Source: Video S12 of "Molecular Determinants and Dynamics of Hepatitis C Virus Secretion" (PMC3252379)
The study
The authors combine RNAi against host membrane-trafficking genes with live imaging of the hepatitis C virus (HCV) capsid protein, core, to study how the virus leaves cultured human hepatoma cells (Huh-7.5). The virus carries a small tetracysteine tag in core (TC-core) that binds a fluorescent biarsenical dye.

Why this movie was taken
It is part of the basic characterisation of TC-core puncta. Huh-7.5 cells were electroporated with TC-core viral RNA, kept 72 hours, then stained with ReAsH (red, labels TC-core) and Ribogreen (an RNA-selective dye, presumably the green channel; it is not specific for viral RNA). Live spinning-disk confocal microscopy, 37°C. The file is a tiny single-panel crop (11 by 52 pixels, 25 frames), with no printed clock or scale bar. The matching figure montage spans 1 min 50 s; the frame interval of this file is not stated (other two-colour movies in the paper used 2 s). The crop is probably about 8 µm tall, inferred from the figure legend.

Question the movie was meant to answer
In a living cell, how is the RNA dye signal positioned relative to a core punctum over time, and does either signal change position?

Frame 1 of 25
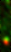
Huh-7.5 hepatoma cells infected with HCV make core, the capsid protein, at the ER. From other work, core then gathers on lipid droplets, packages the positive-strand viral RNA beside nearby replication membranes, and buds into the ER as virions that leave through the secretory pathway. A core punctum could therefore be droplet-bound protein, an assembly site, or a vesicle carrying virus. RNA that stayed with core as it moved would favour a particle or carrier containing genome, so this movie asks whether the two signals keep their relationship over time.

At the start, TC-core is concentrated in one compact punctum, and an RNA-rich focus sits against one side of it. Their edges overlap but their centres are displaced by roughly 0.4 µm, if the estimated crop height is right. That is far larger than a single virion (about 50–80 nm), so the two probably mark neighbouring structures or parts of a larger compartment, although channel misalignment or movement between exposures could produce the same offset.

Ribogreen also labels the surrounding cytoplasm weakly, probably ribosomal and other host RNA, and a second RNA focus at the far end of the crop has little core. RNA foci thus need not contain core, and the adjacent one cannot yet be called viral. A single frame cannot show whether the pair is physically linked.

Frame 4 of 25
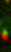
The core punctum and its RNA-rich partner have travelled together by about 1 µm, if the estimated scale holds, so they are probably physically associated or carried on the same compartment. Their spacing changes on the way: core closes on the RNA focus until the two signals almost coincide, then the RNA lies about 0.6 µm ahead of core again along the direction of travel. Core advances fairly steadily while the RNA focus barely moves, then jumps.

A fixed channel misalignment cannot explain an offset that vanishes and returns. If the channels were exposed one after the other, however, a single moving carrier could appear split while moving and merged during a pause, so the separation need not be two structures.

Directed transport along microtubules is plausible, since core puncta were tracked on them in this study. In another study of tagged core, motile puncta rode microtubules apart from lipid droplets, while large core-bearing droplets stayed put (PMC3197604). A short path still cannot exclude passive drift with ER or a droplet. A patch with core and RNA also shows for one frame at the far edge of the crop, too briefly to identify. Ribogreen still cannot show that the RNA is viral.

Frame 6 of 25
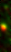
The core punctum and its RNA-rich partner now advance as a unit, which strengthens the case that they share a carrier or are tethered. Core first closes about 0.2–0.3 µm while the RNA stays nearly still, so the two largely overlap. Both then jump roughly 1 µm in one frame interval, on the estimated scale, and arrive still overlapping, with RNA slightly ahead.

A slow step followed by a long one in the same overall direction suits stop-and-go microtubule transport better than steady drift. If frames are 2–5 s apart, the jump averages about 0.2–0.5 µm/s, within the range of motor-driven cargo, but no microtubules are labelled here.

The small gap after the long step does not rule out sequential exposure, because the carrier may have slowed before it was imaged. Real flexing between linked structures, or rotation of a larger compartment, also fits. Overlap at this resolution is not evidence of genome packaging.

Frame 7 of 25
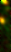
The core punctum and its RNA partner probably make a second long step in the same direction, about 1 µm on the estimated scale, and their centres now nearly coincide. The RNA-rich cap that led core is gone, so the two have closed up, or a larger carrier has rotated to stack them along the viewing axis. Two successive steps favour sustained motor-driven transport over random drift. The weak RNA focus ahead does not advance with them, which argues against whole-cell or stage drift. Close overlap after a long step does not settle sequential exposure, because the carrier could have paused before imaging.

A second, brighter structure carrying both core and RNA has appeared at the far edge of the crop, with its two signals slightly offset. Core–RNA association is therefore not unique to the first punctum. It could have moved in sideways or from another focal plane. With such sparse sampling an identity swap is possible, but would require a jump of roughly 4 µm.

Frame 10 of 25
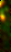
The core carrier slows sharply after its two long steps: core stays put for one interval, then advances only about 0.5 µm over the next two on the estimated scale, in the same direction. A motor-driven carrier could do this by pausing or meeting an obstacle, though drift with the local cytoplasm could also produce so small a movement.

Its RNA signal weakens over core, then strengthens on the leading side until the two are again slightly offset, by about 0.2 µm, with core trailing. The offset was smallest when core was about to stand still and reopened as it crept forward, and it is no larger than core's own movement. Delay between exposures or a small channel shift could therefore produce it, as could flexing between linked structures or rotation of a larger compartment. A faint RNA-rich arm now reaches toward the RNA focus ahead, but whether they connect is unclear.

The second core–RNA structure shifts sideways and partly leaves the crop, its core-rich part lying beside its RNA. Its path differs from the first carrier's, so the two are not simply moving together with the whole cell.

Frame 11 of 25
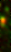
The core carrier reverses, moving back by nearly 0.5 µm on the estimated scale, away from the RNA focus it had been approaching. That focus holds its place, so this is not a shift of the whole field. Microtubule cargo often reverses when opposing motors alternate, but one step this small could equally be recoil of a tethered compartment or local jostling.

RNA signal now flanks core on both sides, with the stronger part still toward the old leading side and a weaker patch on the other. A single delay between exposures would shift RNA one way only, so core may lie within or against a larger RNA-bearing compartment. A separate RNA structure drifting alongside, or movement during the exposure, could look similar.

The faint RNA arm no longer spans the gap ahead, so it was probably not a stable connection. The second core–RNA structure has almost gone, most likely sideways out of the crop or out of focus; this is not evidence of secretion.

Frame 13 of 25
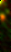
The core carrier resumes its original course after the brief reversal, advancing about 0.2 and then 0.4 µm over the two intervals on the estimated scale. The reversal was therefore a short interruption, as expected if opposing motors compete or a tethered carrier recoils; purified vesicles carrying both dynein and kinesin show such runs, pauses and reversals without other regulators (PMC10662051). The RNA focus ahead meanwhile drifts back toward it by roughly 0.3 µm, narrowing their gap. Their opposite movements rule out a shared shift of the field, but they have not met.

The RNA patch behind core is gone by the first step, so the RNA flanking core was transient, weakening the idea of one stable surrounding compartment. RNA then overlaps core with a slight lead and dims by about 40%, while core dims by about a fifth. A small focus change could account for part of this; the RNA partner may also have slipped partly out of the imaged plane. It stays superimposed on core, so loss of genome is not shown.

A bright core–RNA structure reappears at the far edge, its two signals again offset. If it is the earlier one, its disappearance was an excursion out of view.

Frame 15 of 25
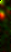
The core carrier nearly stops, creeping forward about 0.25 µm over two intervals on the estimated scale and shifting slightly sideways, as paused or tethered cargo might. The RNA signal first stays largely superimposed on core, then moves ahead by almost 0.5 µm, so it thins over core's centre and forms a cap on the leading side. RNA is displaced rather than lost: its total signal hardly changes, while core brightens.

The offset reopens to about 0.3 µm with little net travel. Two linked structures flexing, or a larger compartment turning, could do this. Core did creep forward as the gap opened, however, so delay between exposures on top of a small channel shift remains possible; loss of genome from core is not shown.

The separate RNA focus ahead reverses its drift, retreating about 0.4–0.5 µm and weakening near the crop edge, so its earlier approach was probably local jostling. The far-edge structure keeps its RNA while its core signal falls and partly returns, probably as its core-rich part moves in and out of view.

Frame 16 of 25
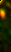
The core punctum closes on its RNA partner while barely advancing: core shifts only about 0.2 µm forward and slightly sideways on the estimated scale, close to one original pixel, while RNA stays almost where it was. Core thus creeps toward the RNA cap and the two overlap strongly again, as a paused carrier might if linked parts drew together or a larger compartment turned. An exposure delay could look the same, with core arriving where RNA had already been recorded.

Both signals brighten, RNA by about half and core more modestly, so the carrier has probably come into better focus. The thin RNA over core one frame earlier was not a lasting separation or genome loss. RNA is strongest over core's leading half and core still extends behind it, so they remain slightly offset.

A dim RNA focus ahead, probably the one seen before, lies roughly 0.6 µm farther away, with faint core signal on its trailing side. That ordering resembles the main carrier's, so a small channel shift may contribute to the offset, although it cannot explain its changes. The cropped far-edge structure now has closer core–RNA overlap.

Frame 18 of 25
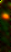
The core carrier pauses for one interval, then slips back and sideways by roughly 0.6 µm on the estimated scale, its largest step off course so far. A motor-driven carrier could do this by reversing or switching tracks, and a tethered compartment by recoiling. A weak core-bearing patch lies just ahead of it during the pause and is gone after the slip; it may be a passing structure, or a short-lived extension of the carrier. The RNA focus ahead also shifts sideways, but much less and without a matching backward slip, so a shift of the whole field explains this poorly.

RNA stays with core through the displacement, which supports a shared or linked carrier. The slight RNA excess remains on the old leading side, which is now the trailing side. A delay between exposures should reverse the offset when motion reverses, unless the carrier had stopped before imaging. The separate focus ahead, which now carries core as well as RNA, has the same order, with core trailing by about 0.2 µm throughout. A small fixed channel shift is therefore the likeliest source of this residual lead, rather than a real asymmetry of the carrier.

The RNA signal falls back within one interval while core stays bright, so the preceding peak was probably fluctuation or a brief focus change rather than RNA joining core.

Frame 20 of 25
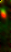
The core carrier resumes its original course after the backward slip and a near-pause, with core moving forward and sideways by about 0.4–0.5 µm in one interval on the estimated scale. The RNA signal shifts farther, roughly 0.7 µm. RNA, which had overlapped core's leading half, now forms a distinct cap about 0.5 µm ahead of core's centre, similar to the start of the movie. The backward slip was therefore a short interruption, as expected for motor-driven cargo changing direction or a tethered carrier being pulled about.

The offset is more than twice the RNA lead during the pause, so a fixed channel shift cannot account for all of it. Linked structures stretching apart, or a larger compartment turning, would fit. Because the gap opened during a step, exposure delay could contribute; core reaching the RNA's position next would support that.

The faint RNA focus ahead has probably moved on to the corner of the crop, where weak RNA signal now lies. That is about 2 µm from the new cap, so the cap more likely belongs to the carrier's own RNA partner than to that focus.

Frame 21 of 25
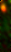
The core carrier makes another long step along its original course, and core closes on its RNA partner. Core advances about 1 µm on the estimated scale while RNA advances about two thirds as far, so the distinct RNA cap is replaced by strong overlap with only a slight RNA lead. Over two intervals, RNA moved farther first and core then caught up, as linked structures stretching and recoiling would do, or a larger compartment turning as a motor pulls it.

Core did not stop where RNA had been but passed that place by roughly 0.5 µm. The test I proposed is therefore inconclusive: a carrier imaged with an exposure delay could have kept moving through that position, then slowed before this frame. The retained RNA overlap argues against the earlier cap having been a lasting separation.

The carrier is now within about 1 µm of the cropped far-edge core–RNA structure. Faint signal lies between them, but blur could produce it, so neither contact nor fusion is shown.

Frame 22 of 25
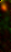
The core carrier slows abruptly after its long step, as a motor-driven carrier might on pausing or a tethered one on reaching its limit. Core moves only about 0.15 µm on the estimated scale, close to one original pixel, so the carrier has nearly stopped near the far-edge structure without visibly merging with it.

RNA stays strongly superimposed on core, with less than 0.1 µm between their centres, supporting continued association after the stretch and catch-up. Both signals dim, core by about a third and RNA by about a fifth, so a small focus change is likelier than selective loss of RNA or core. The weak cytoplasmic RNA signal also falls by about half in this one interval, after staying fairly steady for most of the movie, while the core-channel background barely changes. So abrupt a drop is unlike steady bleaching, and it makes later low RNA readings hard to interpret.

The cropped far-edge structure shows more RNA with about the same core as before. Its RNA-rich part probably moved farther into view, so this is not evidence that material passed between the two.

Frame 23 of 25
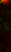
The core carrier has probably taken another long step along its original course, about 1 µm forward with little sideways shift on the estimated scale, and now lies cut off at the crop edge. Its former position holds only weak cytoplasmic signal. The near-stop one frame earlier was therefore probably a brief pause, as in motor-driven stop-and-go transport, rather than a tether reaching its limit. The carrier could instead have left focus while part of the far-edge structure shifted into its place, since the two were only about 1 µm apart.

Core at the edge has little overlapping RNA, and the visible RNA lies mainly to one side, near where the far-edge structure was. If this is the same carrier, its RNA may lead beyond the crop, as after some earlier steps, or may have dimmed; the cytoplasmic RNA signal continues to fall. RNA loss, fusion and secretion cannot be inferred from a structure leaving the field.

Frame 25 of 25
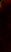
The core carrier has probably left view: its core signal lingers at the crop edge for one interval, then falls to a faint remnant, as expected if it moved onward or out of focus. A separate structure with overlapping core and RNA, probably the far-edge one, holds its place and then slips back by about 0.5 µm along the side edge on the estimated scale. The two part without visible fusion, although an identity swap is possible while both are cut off.

The cytoplasmic RNA signal, already falling for two intervals, now disappears, while the weak background in the core channel changes much less. This followed a long steady stretch, so an abrupt change in focus, illumination or image scaling explains it better than steady Ribogreen bleaching. Low RNA at the remnant is therefore not evidence that core lost genome.

Overall, core and an RNA-rich partner travelled together in fits and starts along most of the crop, with a spacing that repeatedly opened and closed. That favours a linked or shared compartment, but neither viral RNA, packaging nor secretion is shown.

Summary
In infected Huh-7.5 cells, HCV core gathers on lipid droplets and, in other work, packages viral RNA beside replication membranes before virions leave by the secretory pathway. Here one TC-core punctum moved with a Ribogreen-rich partner for about 5 µm on the estimated scale. If the 25 frames span the montage's 1 min 50 s, each interval is about 4.6 s.

Most travel came early (frames 1–7, about 0–28 s), in slow steps and jumps near 1 µm. The pair then slowed, with short reversals at frames 11 and 18 (about 46 and 78 s), before renewed steps at frames 20–21 and probably 23 (about 87–101 s). Stop-and-go motion suggests motor-driven transport: motile core puncta in other work ride microtubules apart from lipid droplets, and nocodazole slows them (PMC3197604). Neither microtubules nor droplets were labelled here, and a tethered compartment could also be jostled. The carrier then probably left view, while the general RNA signal dropped abruptly from frame 22, so its fate is unknown.

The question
The movie answers this partly. RNA lay beside core or overlapped it, usually with its centre about 0.2 µm ahead along the overall route, and both signals changed position. Their centres were roughly 0.4 µm apart at frame 1 and 0.6 µm at frame 4; at frames 3 and 7 they almost coincided. The gap reopened to about 0.3 µm at frame 15 and 0.5 µm at frame 20, and frame 21 showed strong overlap.

Shared travel through frame 22 supports a linked or common carrier. A fixed channel shift may explain the usual small lead but not the wide gaps. A constant exposure delay does not explain them all, since at frame 4 RNA lay well beyond the place core reached next, though it may contribute. Ribogreen does not identify viral RNA, and overlap at this resolution does not show packaging.

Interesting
RNA stayed biased toward the original leading side even when the carrier slipped back at frame 18. A carrier with RNA-bearing membrane on one face would do this, but a separate focus at frames 16–19 showed the same order by about 0.2 µm, so a channel shift is likelier. Confidence in real polarity is low. Simultaneous two-camera imaging with bead calibration would test it.

The core–RNA gap opened and closed within one or two frames, as linked compartments flexing or a larger one rotating might do. Opposing motors can stretch purified vesicles during pauses (PMC10662051). Confidence is moderate that the change is real, low for the mechanism. Fast volumetric imaging would separate these, and nocodazole would show whether microtubule pulling drives it.

RNA on the carrier fell by about a quarter between the first and second halves of the track (frames 1–12 and 13–22), while core did not fall and cytoplasmic RNA was nearly steady from frame 6 to 21. The RNA partner may have partly separated, but bleaching of bound dye, focus or host RNA could explain this; confidence is low. Imaging followed by viral RNA FISH on the same puncta, with an assembly-defective mutant, would test it.

